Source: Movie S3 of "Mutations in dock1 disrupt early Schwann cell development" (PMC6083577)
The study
Dock1 is an atypical guanine nucleotide exchange factor that can activate Rac1, a regulator of the actin cytoskeleton. The authors study zebrafish carrying dock1 mutations and examine successive stages of Schwann cell development, including by live imaging of the posterior lateral line nerve.

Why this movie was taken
It shows a living, anaesthetised larva homozygous for dock1 stl145 (a premature stop codon); a wild-type larva was filmed in the same way as the comparison (Movie S1). Green is the transgene foxd3:gfp, used in the paper as a marker of Schwann cells and their precursors; not every green cell need be one. Red is Lifeact-RFP, which binds F-actin, made from an injected sox10:Lifeact-RFP construct and so present in only some sox10-expressing cells. Single merged panel, confocal, 20× objective, one frame every 3 min for 3 h, about 30–33 h after fertilization (60 frames). No clock, scale bar or labels are visible in the frames checked; the nerve is not marked.

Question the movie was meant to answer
In a dock1 mutant, how do labelled Schwann cell precursors behave over time, and where in them is F-actin found?

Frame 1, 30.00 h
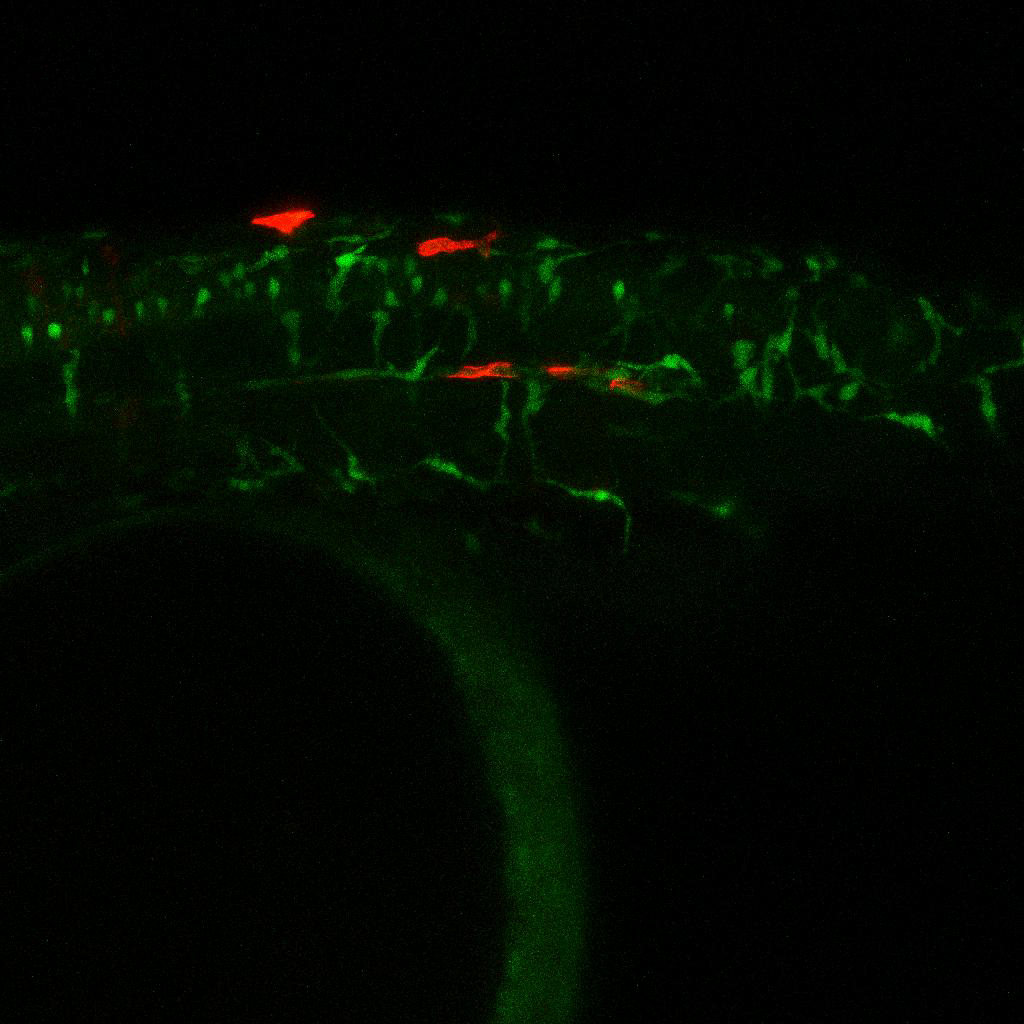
Schwann cell precursors, derived from the neural crest, are strung along what is probably the posterior lateral line nerve, the horizontal chain midway up the flank above the yolk. In wild-type zebrafish, these glia migrate tailward on the growing sensory axons, guided by axonal neuregulin acting through ErbB receptors, then divide, sort the axons and later myelinate them. Moving and shaping processes requires actin remodelling, which Rac1 promotes. Since Dock1 can activate Rac1, the movie asks how precursors behave and where they place F-actin when dock1 carries a premature stop.

At 30 h the mutant already has an elongated foxd3:gfp chain, so precursors have reached the nerve. It ends in a cluster with branched, looping processes, probably the migrating front if the tail lies away from the yolk. Three Lifeact-positive stretches near this end lie along the nerve, and the largest has streaks suggesting F-actin along its edges and extensions. Because the construct is mosaic, unlabelled neighbours are not actin-free. The vertical and ventral GFP-positive cells are probably other crest derivatives, some perhaps on motor nerves; the rounded dorsal ones may be spinal neurons. Two bright dorsal Lifeact cells lie off the nerve. One frame cannot show whether migration is normal.

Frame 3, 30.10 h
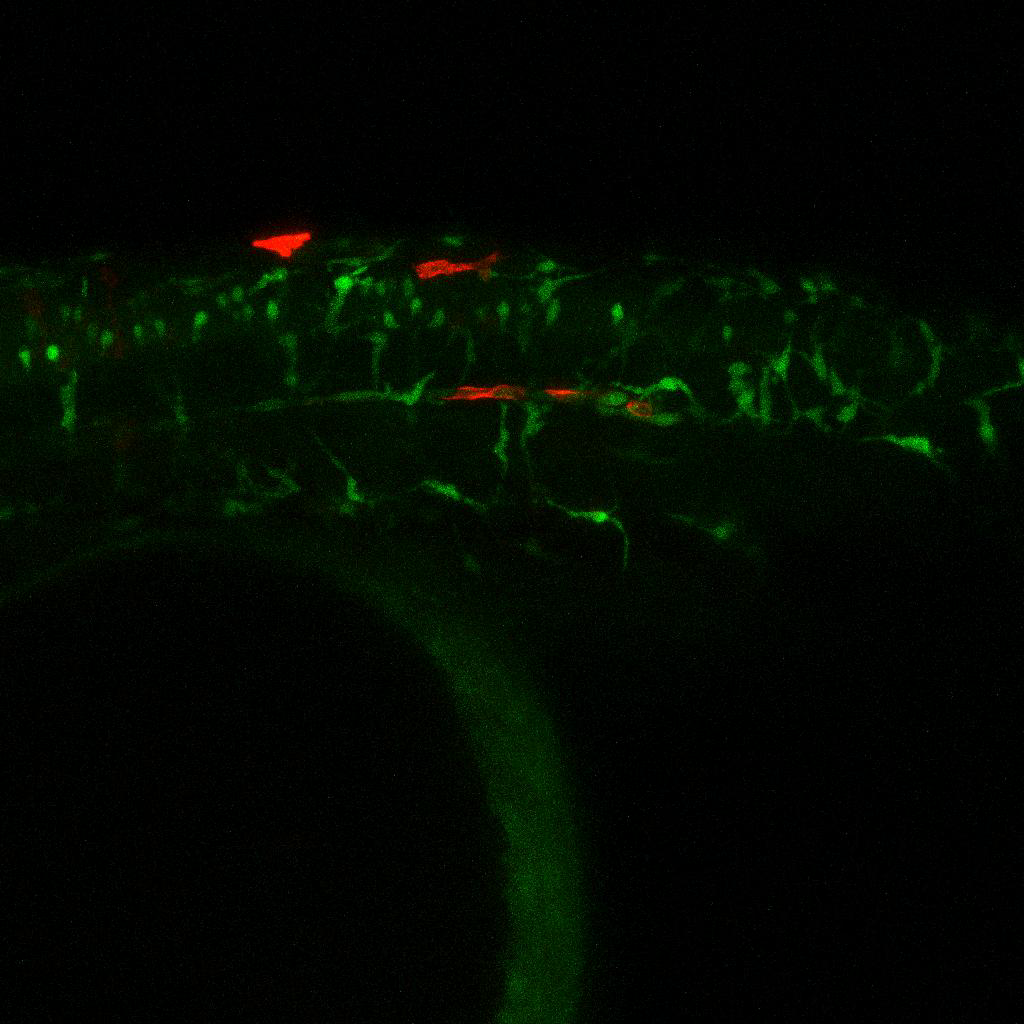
The Lifeact-positive precursor nearest the presumed front is shifting tailward while its actin cortex is reorganised. Within six minutes its F-actin went from a compact wedge to a small ring around a dimmer centre, and moved along the nerve by nearly the ring's own width relative to the dorsal cells. This is probably cortical actin outlining a rounded cell body, with a GFP-positive lobe touching its tailward side. Rounding could also prepare for division, since these precursors are known to divide on the nerve, but no division is visible, and the shift argues against a pause. The whole larva moved in the last step, so a slightly different focal plane could have helped expose the ring.

The largest Lifeact stretch looks a little longer and thinner, with F-actin still in streaks along its margins and a hollow at its tailward end, as expected of a spindle-shaped cell lying along axons. The looped GFP-positive processes persist in place, and the GFP signal ahead of the ring has not clearly advanced. Actin in this mutant is therefore probably dynamic, and one labelled cell gives a first hint of movement.

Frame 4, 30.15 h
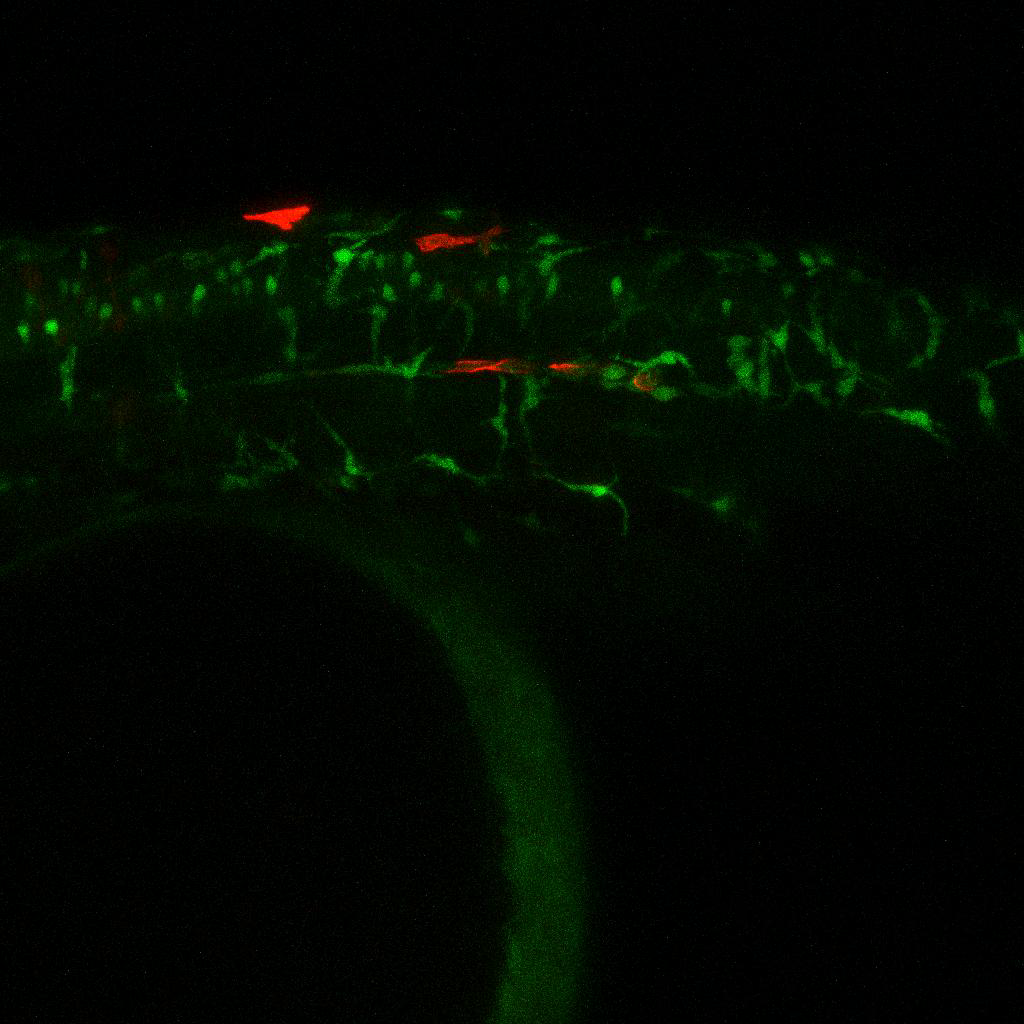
F-actin in the Lifeact-positive precursor near the presumed front is uneven and changes within one 3 min step: the ring is now closer to a crescent, strongest on its trunkward side and fading tailward. As this cell moves tailward, that side is its rear, where contractile actomyosin often gathers in migrating cells, but one frame cannot show that this is a stable polarity. The ring's brevity weakens the idea of rounding for division, although the larva shifted again and a change of focal plane could contribute.

In the largest stretch, F-actin now forms longer, forked streaks that converge along the nerve, and the tailward hollow is less distinct. Relative to neighbouring GFP-positive cells, this stretch sits only very slightly farther tailward, too little to call migration. The frontmost cell differs: its trunkward edge moved a little tailward again while the GFP-positive loop stayed put. Actin rearrangement and displacement therefore occur together in this mutant cell, although its neighbours have not clearly joined in.

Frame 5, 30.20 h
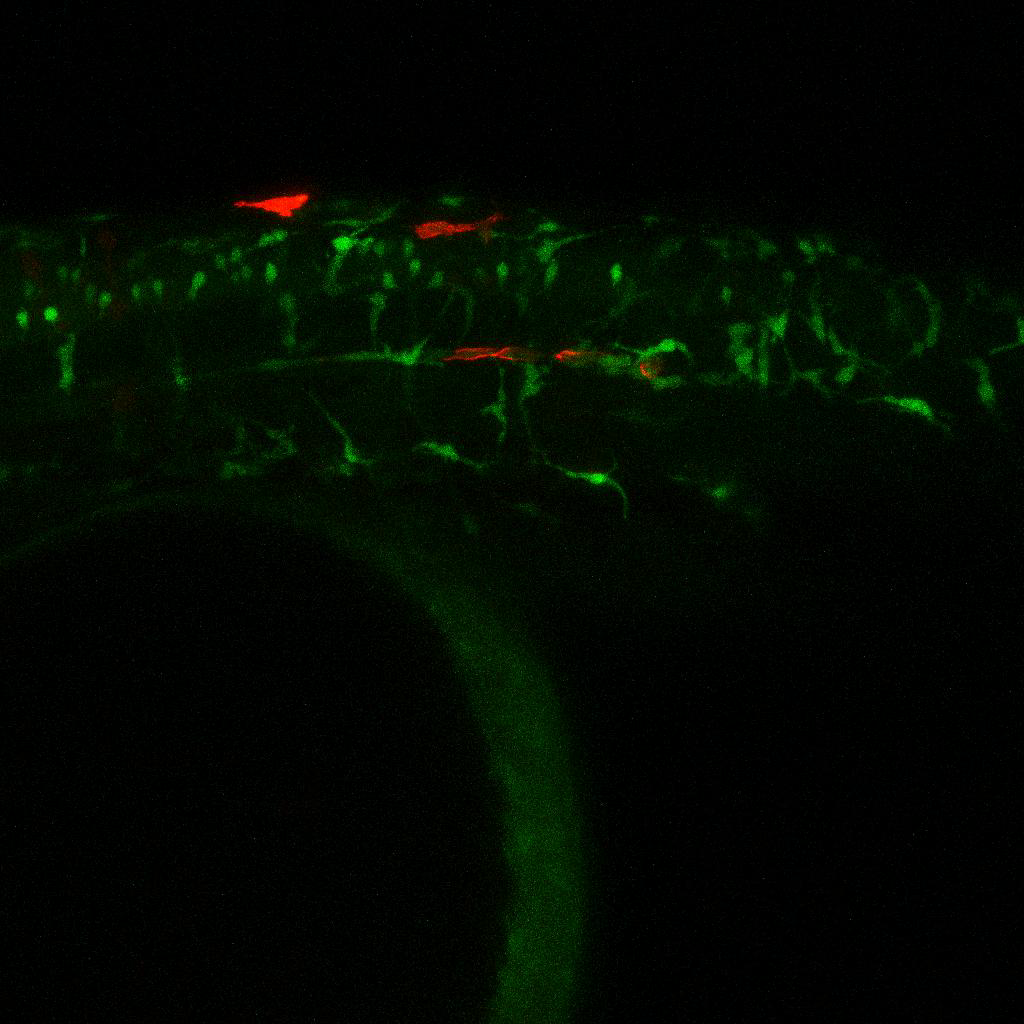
The two Lifeact-positive precursors nearest the presumed front now show F-actin concentrated on their trunkward sides, and those edges have moved slightly tailward relative to the neighbouring GFP-positive loop and the dorsal cells. The crescent persists and is sharper, which strengthens the idea that it marks the rear of a tailward-moving cell. The middle stretch has gained a bright trunkward tip, with thin streaks spreading from it and fading tailward. Contractile actomyosin at the rear, as known in other migrating cells, could retract both trailing edges, but myosin is not labelled, and rearranged cortical actin could shift these edges without moving the whole cell.

The largest stretch keeps its forked F-actin streaks and has barely moved, so behaviour differs between cells. Rounded GFP-positive bodies beside the crescent look flatter and less distinct, perhaps elongating or partly leaving focus. The frontmost cell's shifts add up: in 12 min its trunkward edge has gone tailward by more than the width of its crescent, which looks like the start of migration.

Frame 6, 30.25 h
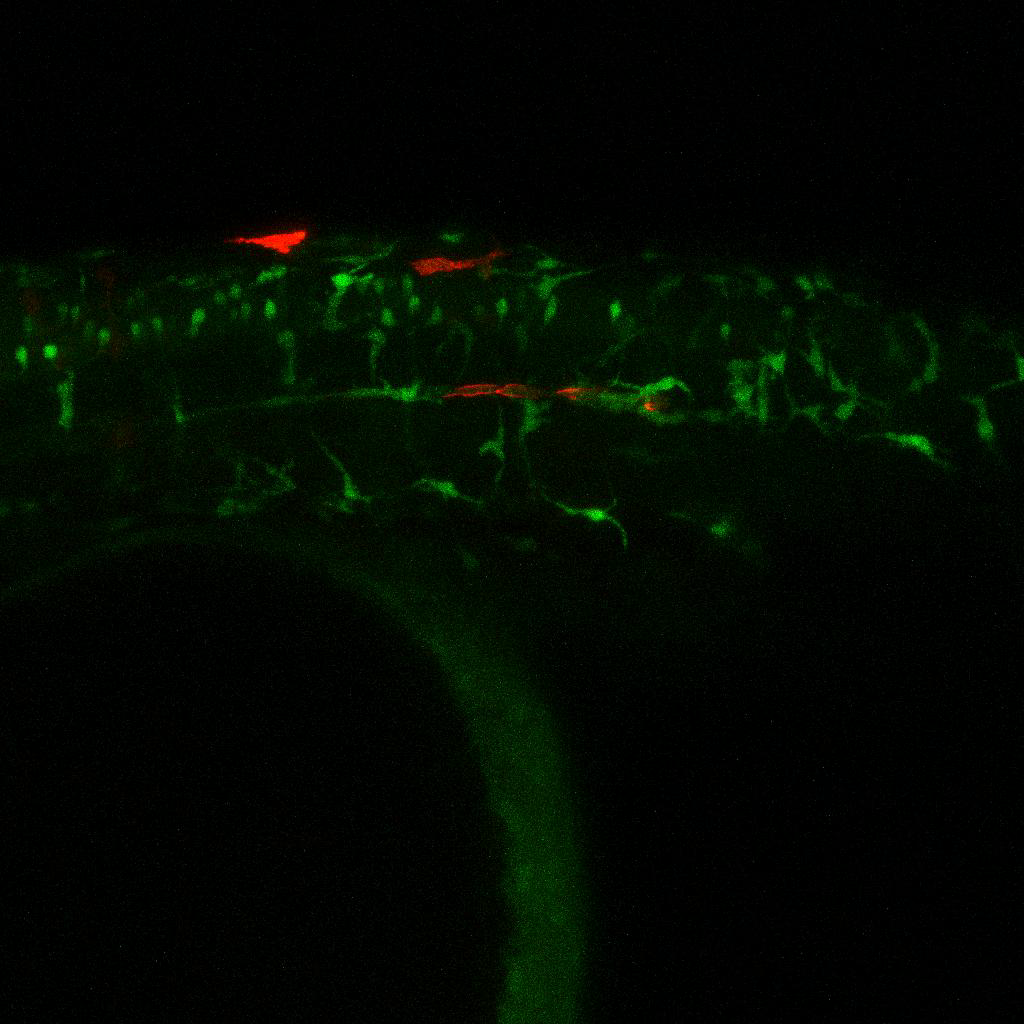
The precursor nearest the presumed front keeps its F-actin polarised. Its crescent has condensed into a small bright patch on the trunkward side, with only faint Lifeact signal tailward, and this edge has again shifted slightly tailward relative to the GFP-positive loop. A third successive frame with the same bias makes a persistent contractile rear more likely, with actin bundles drawing together as the rear retracts, though a change in focal plane could also shrink the crescent.

The middle stretch did not continue its shift: its trunkward tip stayed put while F-actin behind it broadened into a short two-pronged wedge, so its earlier displacement may have been a brief retraction or local actin rearrangement. In the largest stretch, the streaks now outline two lens-shaped compartments meeting at a bright junction. These could be two abutting precursors or one cell with a waist. Its trunkward end has not moved. Ahead of the frontmost cell, GFP signal along the nerve has strengthened where only a thin thread lay before, so a leading process is probably extending as the rear follows.

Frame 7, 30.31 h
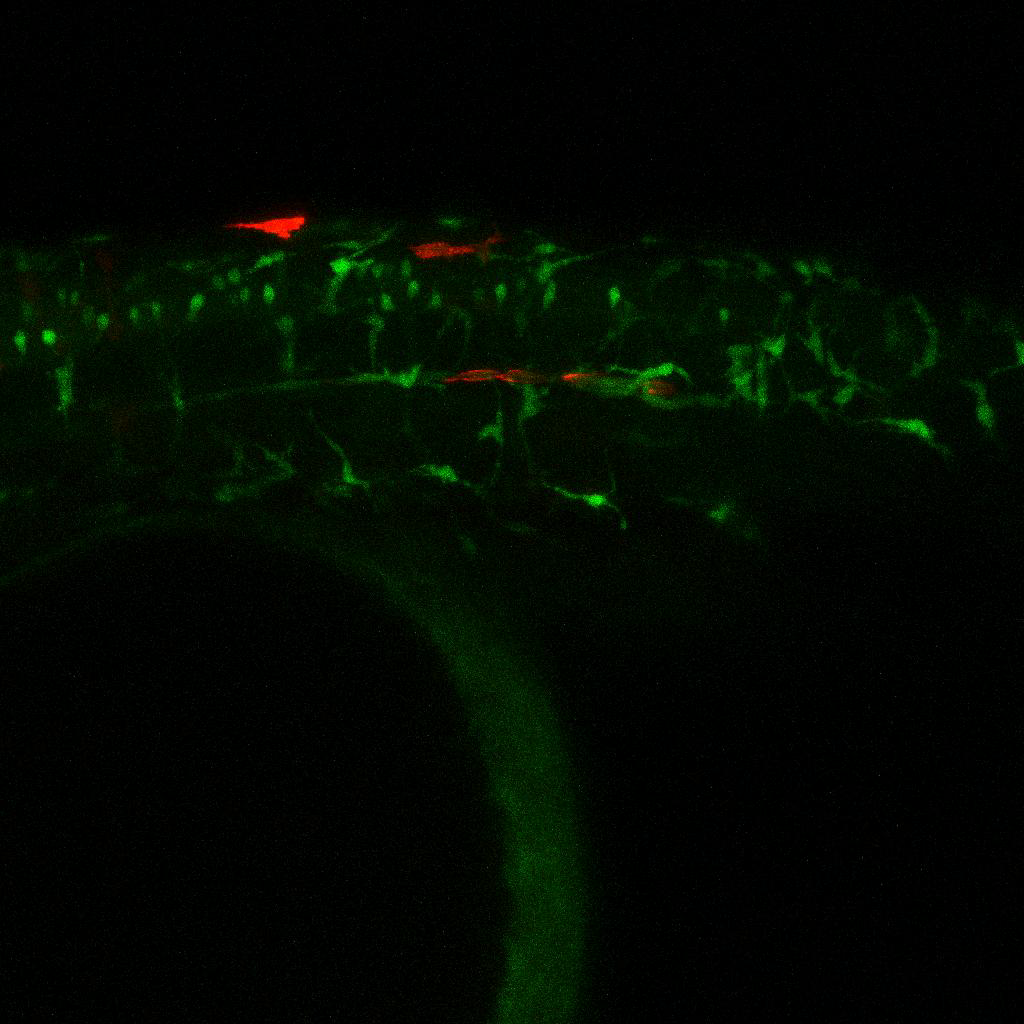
The middle Lifeact-positive precursor has resumed retracting its trunkward end. Its F-actin-rich tip moved slightly tailward relative to the dorsal cells and GFP-positive loop, while the two prongs merged into a smoother taper along the nerve. The pause at 30.25 h now looks more like a break between retraction steps, as in cells that move by alternately anchoring and releasing their rear. Whole-cell movement remains unproven, because this cell's leading end cannot be separated from its GFP-positive neighbours.

In the precursor nearest the presumed front, the trunkward edge crept tailward again, while Lifeact signal spread tailward from the small patch across more of the cell. The trunkward bias remains but is weaker, so the earlier condensation was not a steady contraction; actin may be reassembling tailward, or more of the cell has entered focus.

The largest stretch keeps its two compartments and anchored trunkward end. GFP signal ahead of the frontmost cell now reaches toward the vertical GFP-positive cell, so this part of the mutant chain is probably advancing.

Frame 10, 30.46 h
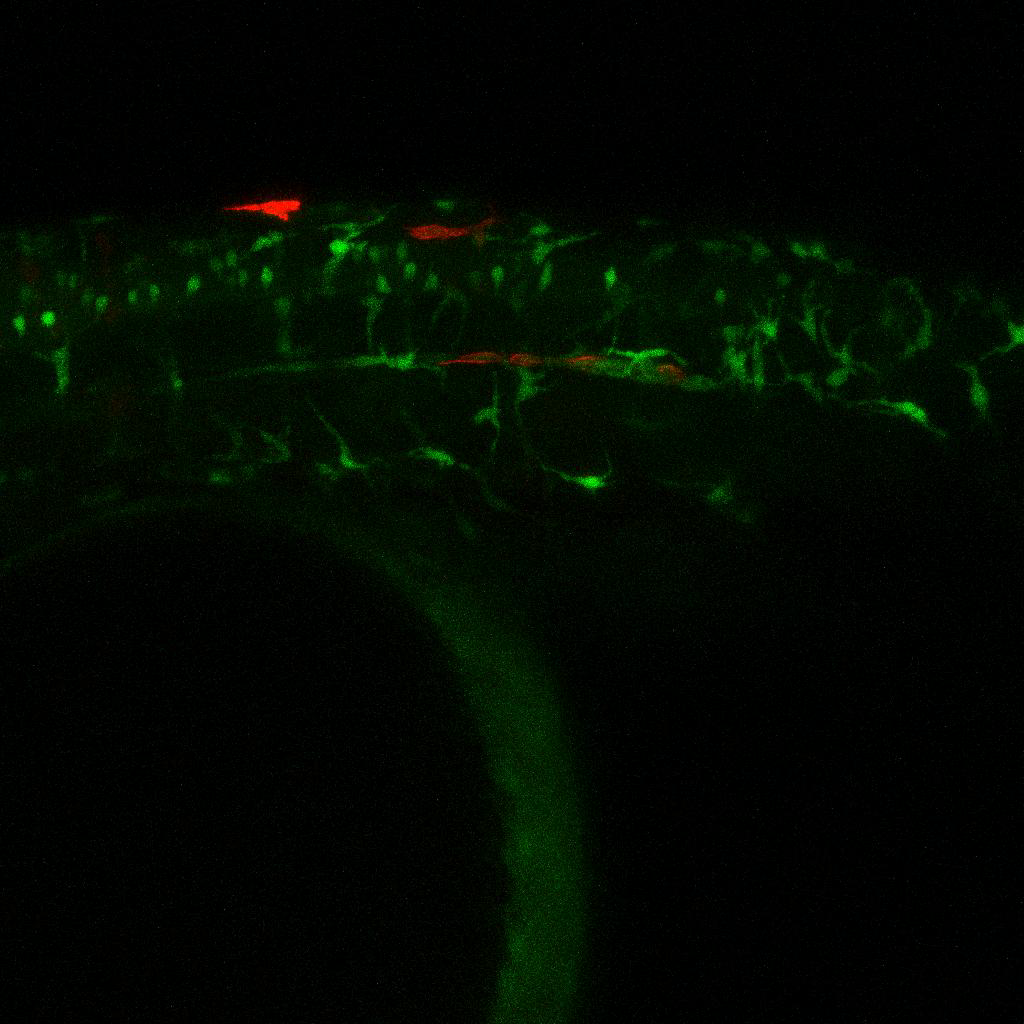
The two Lifeact-positive precursors nearest the presumed front are moving tailward along the nerve, so dock1 mutant precursors can probably still translocate. Relative to the dorsal cells, the frontmost one advanced in several small steps over these 9 min and now lies nearer the tailward tip of the GFP-positive loop; a GFP-positive lobe just ahead of its F-actin moved with it, which makes this more than a shift of actin alone. As they moved, the middle cell lost its bright F-actin tip and the signal evened out along a spindle, so a strongly concentrated rear is not kept at every moment, although focus and early bleaching may contribute.

The largest stretch kept its trunkward end anchored while its tailward compartment slid ahead, opening a narrow gap. This favours two abutting precursors over one waisted cell, with the tailward one now leaving.

The stationary GFP-positive loop has spread into a more branched shape. Below the nerve, a GFP-positive cell, probably another crest derivative, withdrew its ventral process by 30.41 h but kept a dorsal one, so protrusions elsewhere remain dynamic.

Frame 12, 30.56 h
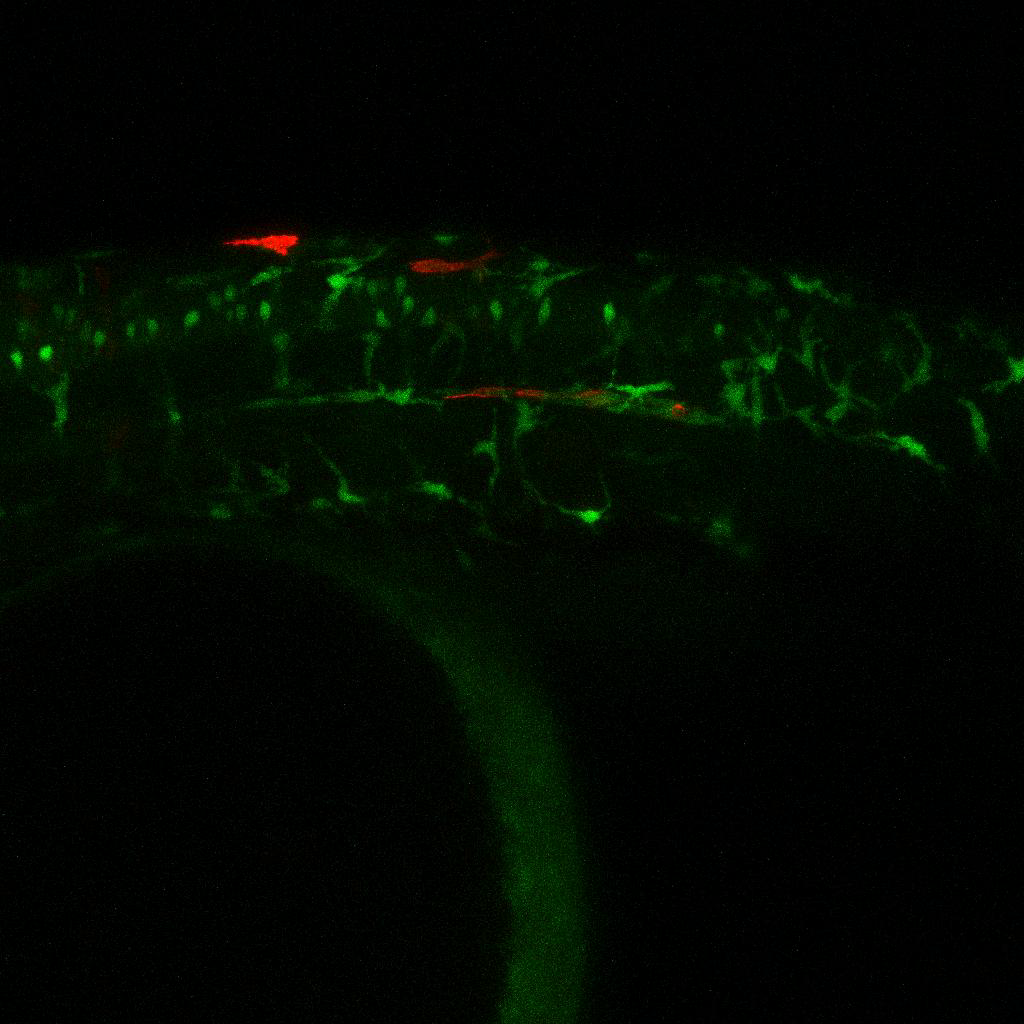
The labelled precursors keep moving tailward, and the trunkward part of the largest Lifeact stretch, anchored until now, is starting to join in: its tip drew slightly tailward relative to the dorsal GFP-positive cells, and its compartment flattened into thinner streaks. Its rear is probably being released while the cell stretches along the axons. The tailward compartment has moved farther, and the middle cell also edged tailward.

The frontmost precursor changed most. Its F-actin condensed from a broad patch to a small arc or ring, because its trunkward edge moved tailward while its tailward edge held nearly still. That fits retraction of the cell rear. GFP signal directly ahead of the ring extends as a lobe toward the vertical GFP-positive cell, so the rear is probably catching up with a body or leading process already farther along. Local actin reassembly, rounding or a focus change after the larva's latest shift could also contribute.

The GFP-positive loop has simplified, losing some of its branching on the tailward side, but stays in place, while the GFP-positive lobe beyond it has advanced. Retraction at the rear and progress ahead therefore occur together in this mutant.

